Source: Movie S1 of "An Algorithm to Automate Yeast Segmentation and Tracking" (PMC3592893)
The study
The authors present a computer method that outlines individual budding yeast cells (Saccharomyces cerevisiae) in phase contrast images and follows each one through time. It sums watershed segmentations made at all possible brightness thresholds. Cells are selected in the final frame and tracked backwards; the movie's clock runs forwards.

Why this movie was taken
It is a performance test on cycling cells, apparently one of three fields of view (Movies S1 to S3; the caption gives no details). Cells of a W303-congenic strain (which one is not stated for this movie) are in a microfluidic flow cell at 30°C under constantly flowing synthetic complete medium with 2% glucose, with no pheromone. Left panel ("segm. + phase"): computed outlines over the phase image. Right panel ("phase only"): the same field without outlines. Phase brightness is shown in false colour, not fluorescence; the meaning of the individual outline colours is not stated. One image every 3 min, with the printed clock running from 0 to 300 min; 63x objective, no scale bar given.

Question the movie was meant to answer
How well do the computed outlines match and follow individual cells over time, and where or when, if at all, do they fail?

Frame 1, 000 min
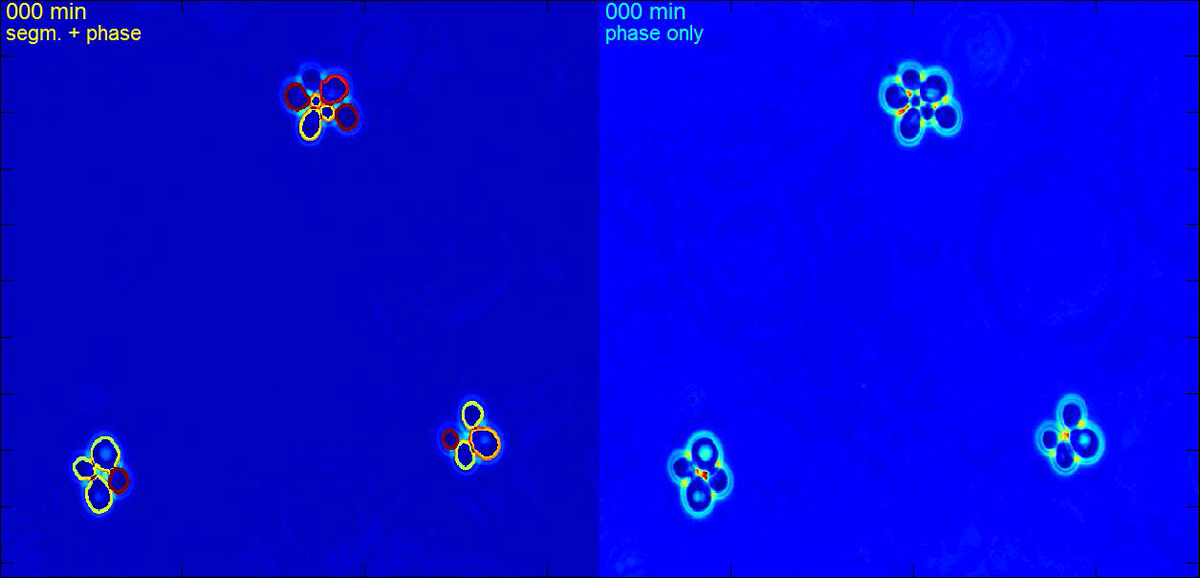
Three small colonies of budding yeast are starting out with plenty of empty space, each probably descended from one or a few founders whose progeny stayed side by side. The upper colony has about five large bodies around two much smaller ones, which are probably buds. The two lower colonies have about four bodies each, of unequal size, as expected when buds and young daughters sit beside older mothers. Phase contrast shows cell edges but not nuclei or septa, so a large bud cannot be told from a daughter that has already separated.

In budding yeast generally, Cdc42 and actin direct secretion to one site, so the bud enlarges while the mother grows little. After mitosis, cytokinesis and septum digestion free a daughter that is usually smaller and spends longer in G1. With flowing glucose and no pheromone to arrest G1, cycles of roughly 90 min are typical, so 300 min should allow about three doublings.

That growth tests the tracking: bodies appear tiny, enlarge and become crowded. Outlines already follow most bodies, including the two tiny central ones, but the uppermost cell of the upper colony has no obvious outline. Bright phase halos where cells touch could blur their true borders.

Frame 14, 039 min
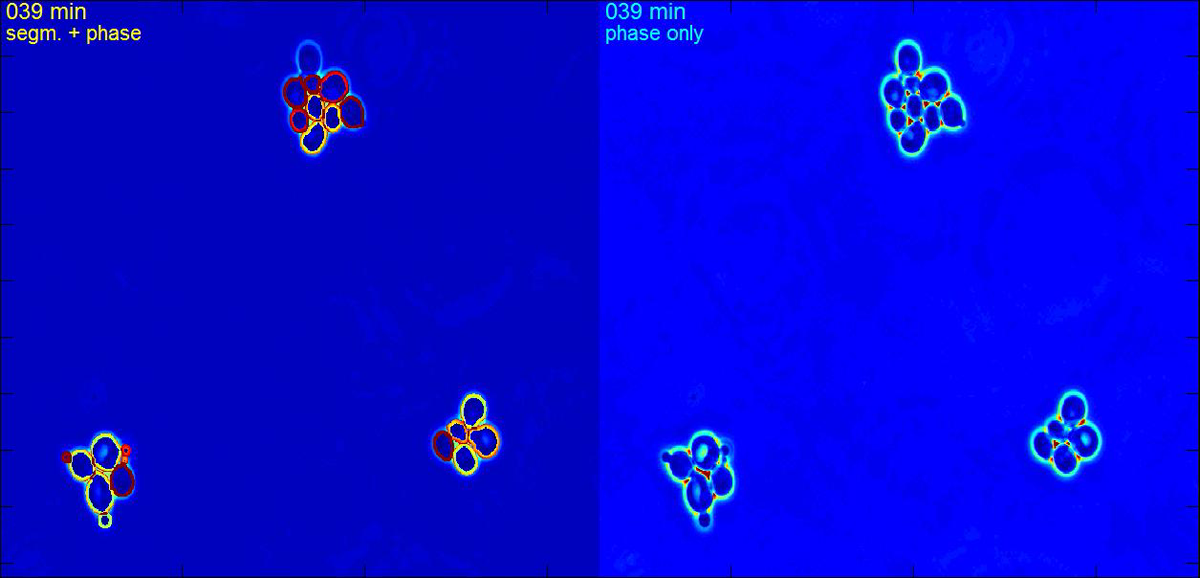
All three colonies have entered a new round of budding, and polarised secretion is probably concentrating growth in the small bodies. The upper colony's two tiny central bodies have enlarged at least twofold while most older cells gained only about 10 to 30% in area, supporting their reading as buds. The uppermost cell is the exception: it roughly doubles in area without a bud, as expected of a small daughter growing through G1 before Start. Three more buds appeared there, one at the lower left by about 9 min, another beneath the uppermost cell by about 27 min and a speck on the rightmost cell by 39 min. The lower right colony gained an inner bud by about 18 min.

The lower left colony shows no new bud until about 24 to 27 min, then carries four on its outer edge by 36 min. Such close timing suggests related cells passed Start together, though phase images cannot show that.

Expanding inner bodies probably pushed the uppermost cell outward, since the packed bodies rearrange as it moves.

Outlines catch most buds within minutes. Two adjoining outlines beside the lower left colony may mark two buds or one split bud. The uppermost cell remains unoutlined, perhaps because backward tracking never reached it.

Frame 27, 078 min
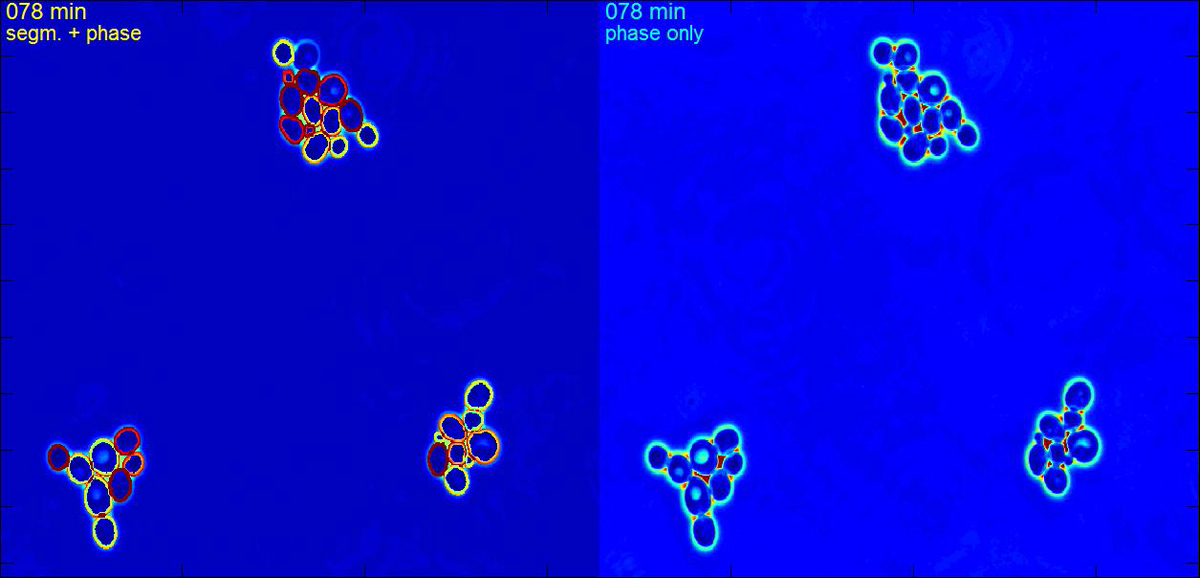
The lower left colony is carrying one near-synchronous budding round forward: four small bodies have enlarged beside four older cells, and the outermost ones now approach mother size. The two adjoining outlines questioned earlier both grew into separate bodies, so they mark two buds. No further bud has appeared there, which fits mothers still occupied with S, G2 or mitosis, or newly divided and back in G1; the phase images cannot tell these apart.

The upper colony is less synchronous. Buds emerge beside the uppermost cell and the rightmost cell by about 45 min and near the bottom cell by about 60 min, with another small one on the left flank later. In the lower right colony, buds grow between existing cells from about 51 to 60 min, probably pushing the top cell outward.

The tracker follows the bud beside the uppermost cell while still missing that cell, so the failure is cell-specific. One small outline inside the upper colony may enclose a bright gap instead of a bud.

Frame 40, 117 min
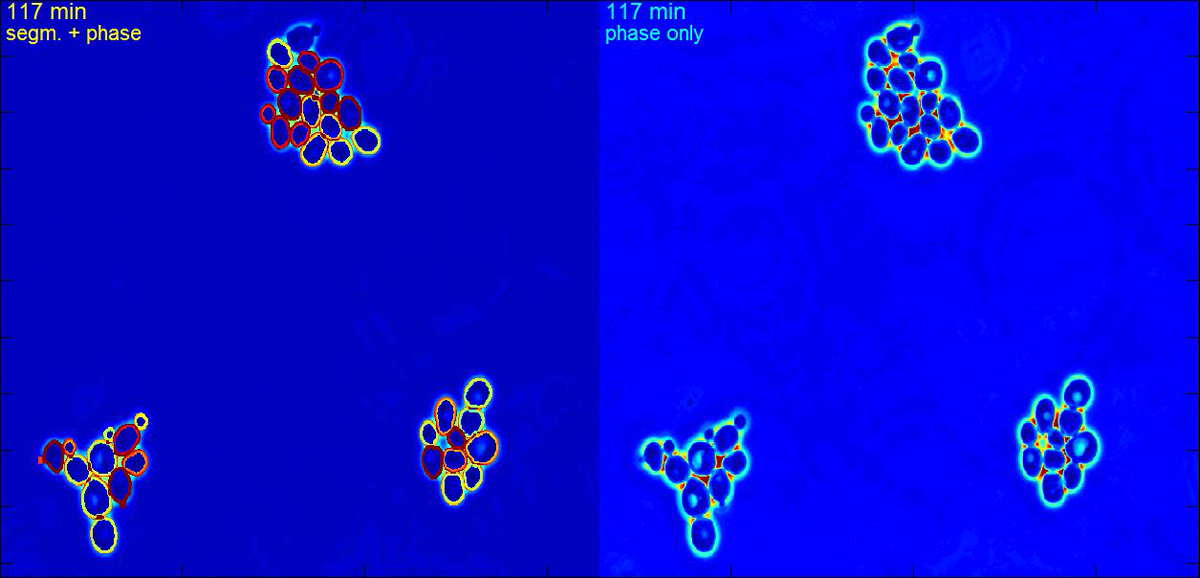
Budding has resumed in the lower left colony after a pause: no new bud shows through about 96 min, then small bodies appear beside the outer cells from about 102 min, with more at 114 to 117 min. The last wave began near 24 to 36 min, so the spacing of roughly 75 to 80 min fits mothers finishing division, crossing G1 and passing Start again, with partial synchrony kept.

The other colonies continue to bud asynchronously. In the upper colony a left-flank bud emerges by about 96 min, the uppermost cell opens one on its outer side by about 102 min, and others enlarge between older cells, probably pushing the top cells outward. In the lower right colony a bud opens among the central cells by about 93 min and another enlarges along the lower edge. The upper left cell there swings upright between 90 and 93 min, probably as crowding by its neighbours overcomes their contacts.

The questionable inner outline in the upper colony enlarged into a clear cell body, so it marked a bud, not a gap. The tracker catches most new buds early, but it still misses the uppermost cell and the bud on its outer side. At 87 to 90 min a small outline also cuts into the lower right colony's upper left cell, where phase shows one intact body.

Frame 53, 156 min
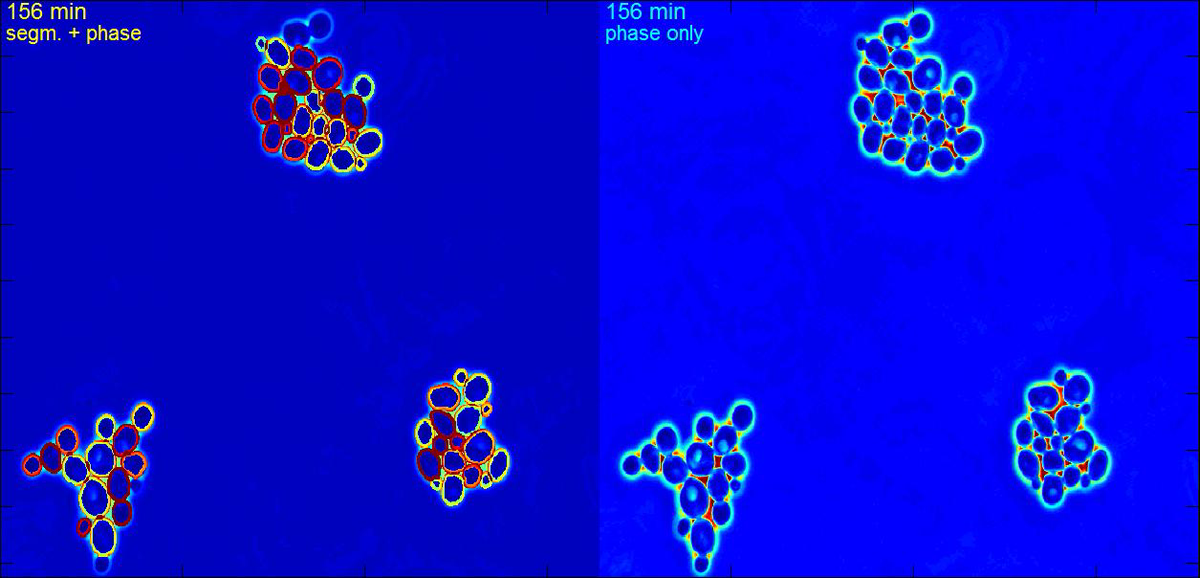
Proliferation continues in all three colonies, but synchrony in the lower left is loosening. Its buds from 102 to 117 min have enlarged greatly, while new ones emerge later: one at the tip of the bottom cell by about 141 min, another beside that cell by about 147 min and one on the right flank by about 150 min. The bottom cell is itself the bud that emerged near 27 min, so it took about 115 min to open its first bud, against 75 to 80 min between the colony's waves. This fits daughters spending longer in G1 before Start, as measured in W303-congenic cells [PMC2756959], though it is one clear pedigree.

In the upper colony, a right-flank bud emerges at about 123 min and enlarges severalfold by 156 min, as expected for sustained polarised secretion. Others appear on its upper-left and lower-right flanks by about 138 to 144 min. In the lower right colony, buds appear beside the top cell and along the lower edge; its upper-left cell turns sideways after 144 min, probably displaced by neighbours' growth.

The uppermost cell's bud nears mother size, confirming it as a bud, yet both remain unoutlined, as does the bottom cell's tip bud. These lie near the field edge, where cells may leave or be excluded before the final-frame selection. The right-flank bud also lacks an outline, although it lies well inside the field.

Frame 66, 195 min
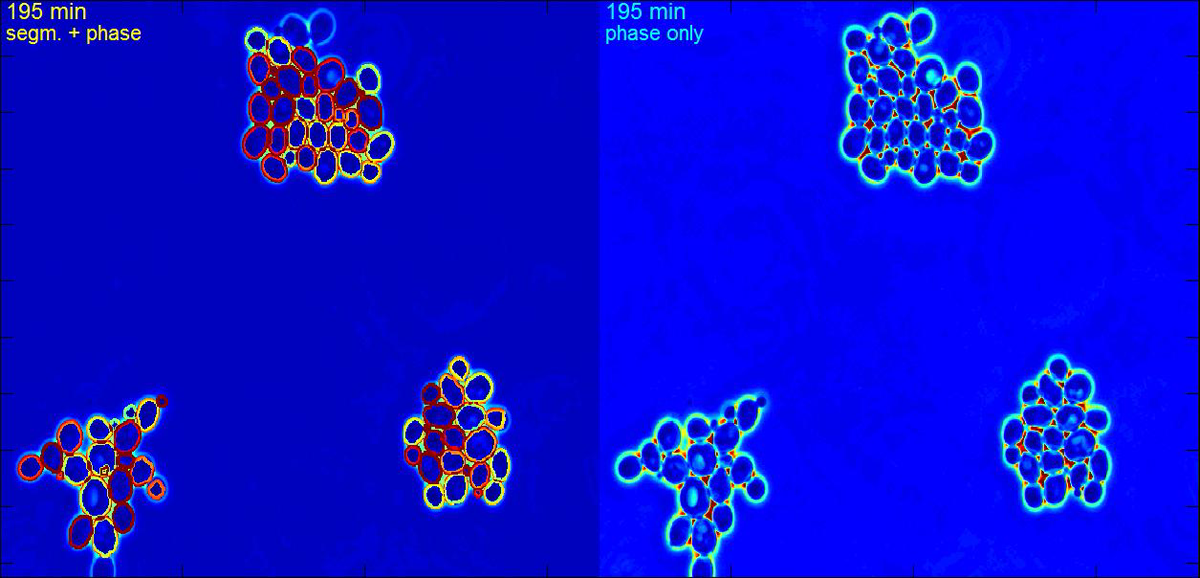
All three colonies keep growing as buds opened earlier fill out, and the lower left colony shows another pause and return of budding. No new outer bud is evident there from about 150 min until 180 to 186 min, when two appear on and beside its upper right cell, while another opens between its central cells and grows quickly. That is roughly 70 to 80 min after the wave at 102 to 117 min, so some cell-cycle timing probably persists despite the later stragglers.

In the upper colony, the upper-left and lower-right buds approach full size, and expanding inner bodies pack into near-rows, probably by pushing on neighbours. The lower right colony adds a left-flank bud by about 174 min, and its sideways cell turns upright again.

The lower left colony's right-flank bud, already visible at 156 min, is outlined only at 195 min. It lies away from the field edge, so edge loss cannot explain every miss, though the bottom tip bud is now cut off there. A tiny new outline also sits inside that colony's central cell, where phase shows no bud boundary. In the upper colony, narrow outlines from 186 min slice up a region holding one or two small bodies, so crowding is causing local false divisions.

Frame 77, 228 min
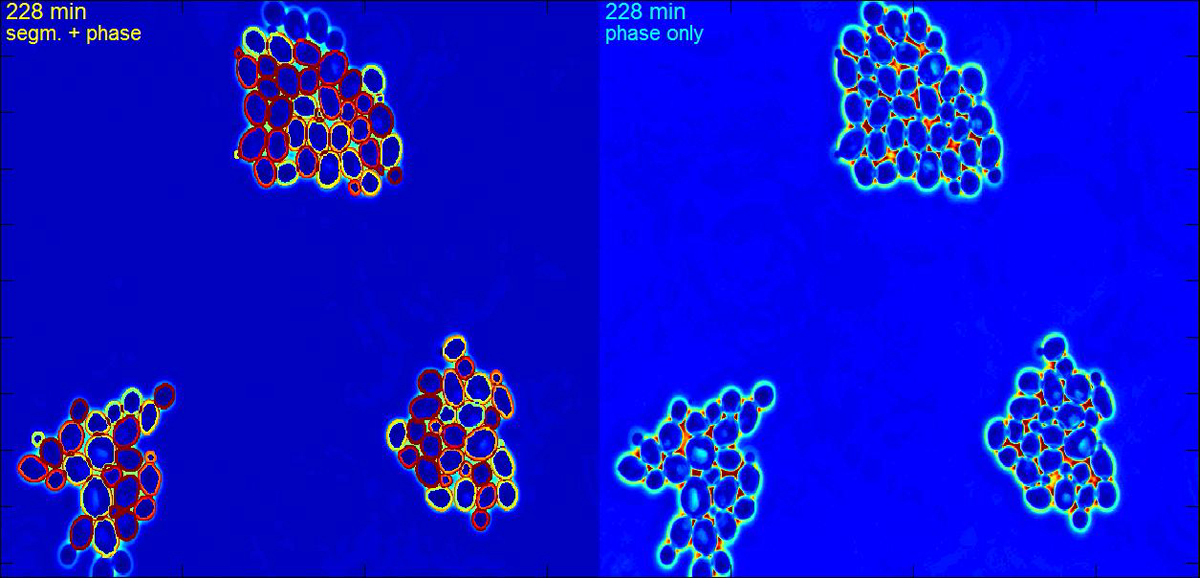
The lower left colony is now fully into its third clear budding wave, but that wave has broadened. After the two upper-right buds came one in the left arm by about 204 min, more at the bottom and upper-left flank by 216 min, and one on the right flank by 222 min. A spread of roughly 40 min means synchrony is fading, as expected when mothers and daughters spend unequal times in G1.

In the lower right colony, a bud growing beneath the top cell from about 207 min probably pushes it outward, while the lower-edge bud enlarges and protrudes. A right-flank cell swings upright by 201 min and bears its own bud by 222 min. The upper colony buds along its lower-right edge and, by 216 min, beside its untracked top cells.

One tiny outline in the left arm grew into a true bud. The one inside the central cell stays there without a matching body until about 216 min; a bud then opens at that cell's lower edge, so the outline probably ran ahead of the bud because tracking runs backwards. The outline on the right-flank bud covers only part of it until 222 min. Untracked cells now cluster at the top and bottom field edges, supporting edge loss as the main, though not only, cause of misses.

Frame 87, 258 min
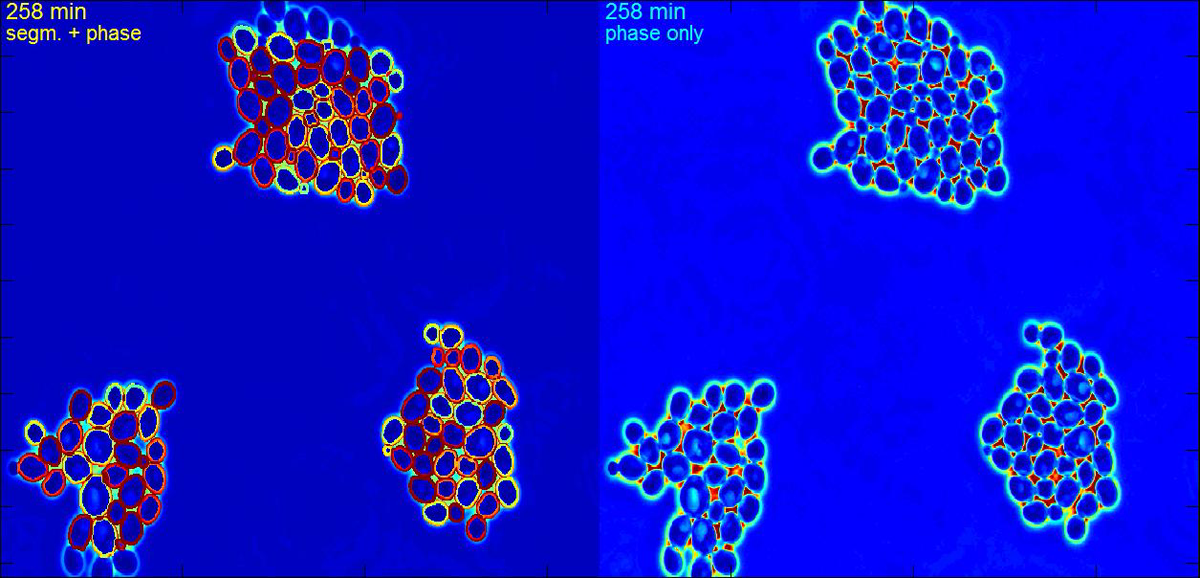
The buds opened in the last wave are now in their fast expansion phase, and new rounds start while they fill out. In the upper colony, the lower-left flank bud grows from a speck at 228 min to nearly cell size by 258 min, a good example of sustained, probably actin-guided secretion into a single site. A bud is clear on its upper-right flank by about 231 min, and tiny ones appear on the right flank and bottom edge by about 258 min, so this colony remains asynchronous.

In the lower right colony, the top cell enlarges a bud on its outer left side and is lifted further outward, probably by growth of the small body beneath it. A right-flank bud grows from about 231 min and a left-flank one appears by about 252 to 258 min. The lower left colony mainly enlarges its third-wave buds, but its left tip opens a new one from about 240 min, so budding there no longer stops cleanly between waves.

Tracking catches most of these buds, but the top cell's left bud, visible since about 228 min, is outlined only at 246 min, and the left-tip bud is still unoutlined. From 255 min a small outline left of the body beneath the top cell encloses only background, and angular outlines inside the upper colony may mark gaps.

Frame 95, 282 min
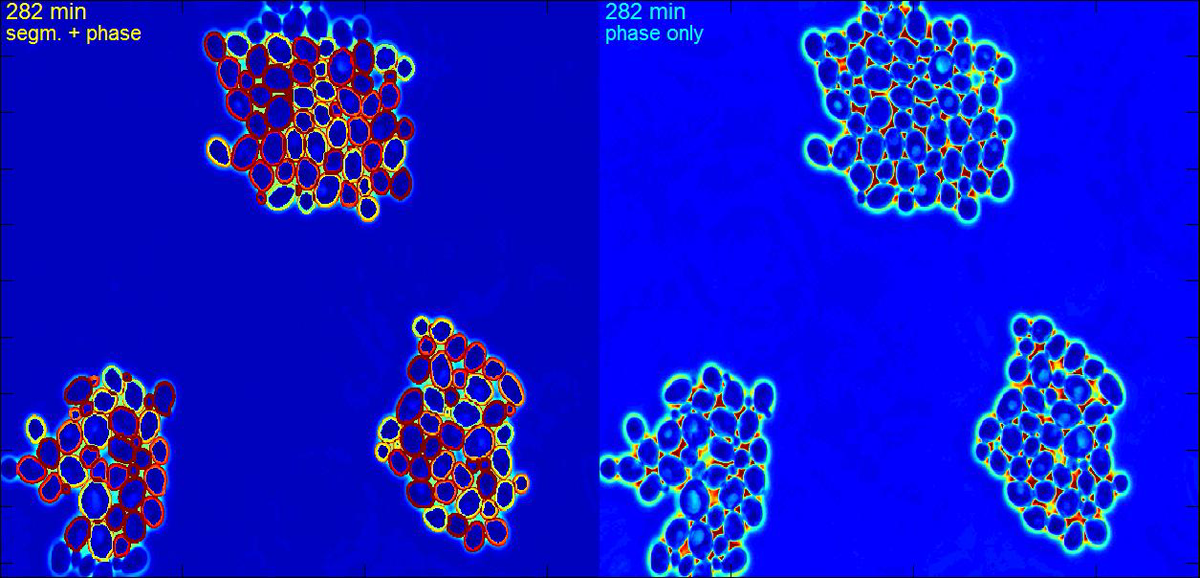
Budding continues in all three colonies, and the youngest buds are in fast polarised growth. In the upper colony, the right-flank and bottom-edge specks seen at 258 min enlarge steadily into clear buds, while another appears at the lower-left edge by 270 min. The lower right colony has a new bud on its lower right flank by about 267 min, a small one higher up by 276 min, and one near the top cell from 264 min.

Packed growth also reshapes the colonies. In the lower left, a top-edge cell shifts outward between 270 and 273 min and its left neighbour then tilts, probably as pressure from expanding neighbours overcomes their contacts. Several tiny outlines there by 282 min could be the start of a fourth budding wave, though some may enclose gaps.

The tracker follows the new flank buds from small sizes. The bud near the lower right colony's top cell appears where an outline already enclosed bare background, so that track probably ran back past the bud's emergence. The still-unoutlined left-tip bud now meets the field edge, so edge loss probably explains that miss. A pale, unoutlined area inside the upper colony's upper right flank is more likely a widening gap than a missed cell, because it opens from a bright space between parting cells and lacks a cell's dark interior.

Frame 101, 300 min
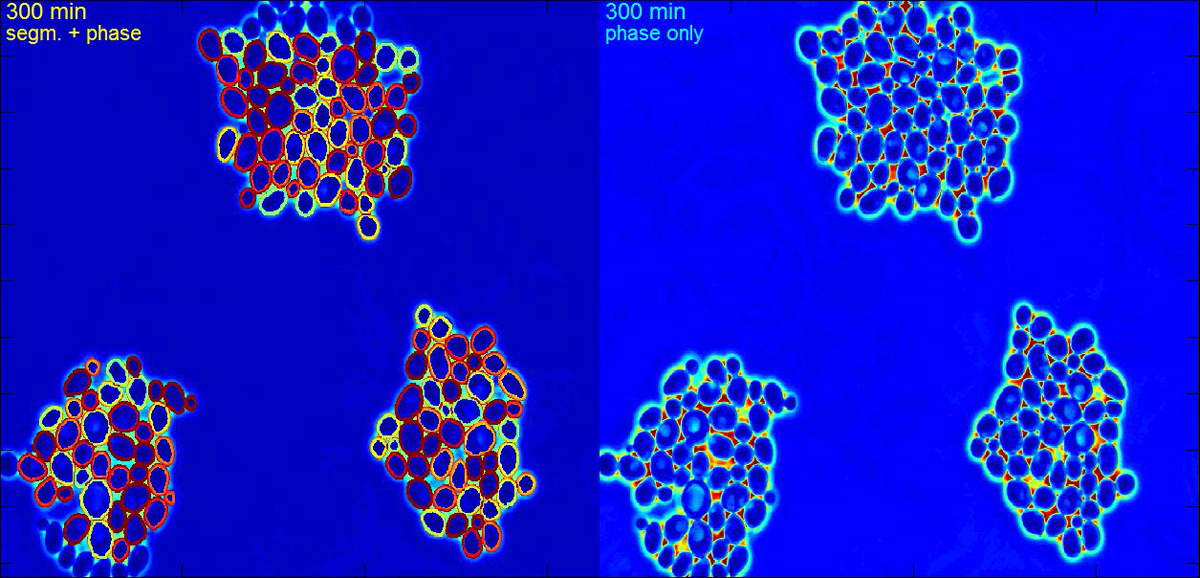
The lower left colony is in a fourth round of budding, with new buds clustered from about 270 min. The speck beside its top cell grows into a clear bud, another on the upper-left edge is clear by about 288 min, and the upper right cell carries an outward bud that enlarges quickly. A right-flank bud shows by 300 min. Synchrony is now loose, since this round follows the broad third wave with little pause.

Packing also tightens: protruding left-flank cells in the lower left and upper colonies swing in against their neighbours, probably through contact and growth pressure. In the lower right colony, the top cell is pushed outward and the right-flank buds fill out.

The field has gone from roughly 15 bodies to about 160, buds included, a little over three doublings and so a mean doubling time near 90 min, as expected in rich glucose.

The outward bud is outlined only at 300 min, though visible since about 288 min. Several bodies at the top, left and bottom borders are still untracked in this last frame, where cells are selected, so exclusion near the border probably explains them. A few at the lower left colony's base do not touch the border, so that explanation is incomplete. The pale area inside the upper right flank still has no dark interior and probably remains a gap.

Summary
Budding yeast proliferate by directing secretion and new wall growth to one site, so a bud enlarges while its mother changes little, then separates as a new cell. In constant glucose without pheromone, nothing visibly arrests this cycle. Three colonies with roughly 15 bodies, buds included, at 0 min reach about 160 by 300 min, a little over three doublings, or about 90 min each.

The lower left colony shows loosely grouped budding waves near 24 to 36, 102 to 117 and 180 to 222 min, with another cluster from about 270 min. The first two are tight, the third spreads over roughly 40 min, and a few buds open before the fourth. Unequal G1 lengths in mothers and daughters, known from other work [PMC2756959], probably explain that loss of synchrony: the bottom cell, itself a bud near 27 min, opens its first bud about 115 min later, while the early waves are 75 to 80 min apart. The other colonies bud asynchronously. Growing inner cells probably push outer cells away or turn them. The upper colony packs into near-rows, while the lower left colony, still branched at 195 min, is compact by 300 min. Nuclei and septa are not visible, so cycle stage and separation are inferred.

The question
The movie answers this partly. Outlines match most separated and crowded cells, and usually catch buds while small (78, 195 and 258 min). Failures are local and of three kinds. First, some bodies are missed: the uppermost cell lacks an outline from 0 min, and untracked bodies gather at the field edges by 258 and 300 min. Exclusion near the border in the final-frame selection probably explains many; in the companion Movie S2, whose colony stays clear of the borders, nearly every body is outlined at 300 min. Some unoutlined bodies at the lower left colony's base, however, lie no nearer the edge than outlined neighbours. Second, some buds are outlined late or only in part: one on the lower left colony's right flank, visible by about 150 min, is outlined at 195 min and fitted fully only at 222 min. Third, some outlines enclose no separate body: one lies inside a cell from 195 to 216 min and one on background from 255 to 261 min. A bud later appears at each place, as expected if a backward track overruns the bud's emergence, so an outline's start is not always a birth time. Correct identity over time cannot be verified without cell labels or a manual reference.

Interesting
First, budding waves persist in one colony but not its neighbours. Its founders may have been close relatives at similar cycle stages, with synchrony later eroded by mother-daughter asymmetry. I am fairly sure of the early waves and less sure of the cause. Whi5 and bud-neck markers, followed through pedigrees in many colonies, would test it.

Second, colonies differ in shape: the lower left one has arms at 78 and 195 min, while the upper one is compact. Bud-site choice, adhesion or incomplete separation could contribute, and later filling suggests mechanical packing. The difference is clear, the cause a guess. Bud-scar staining, bud-site mutants and gentle separation by flow could distinguish these.

Third, a large cell with a pale interior seems to stay near the lower left colony's centre from 0 to 300 min. It could be an older mother with a large vacuole, or simply a thicker or defocused cell. I am moderately sure it is one cell and unsure of the cause. Vacuole dye, bud-scar counts and focal stacks would help.

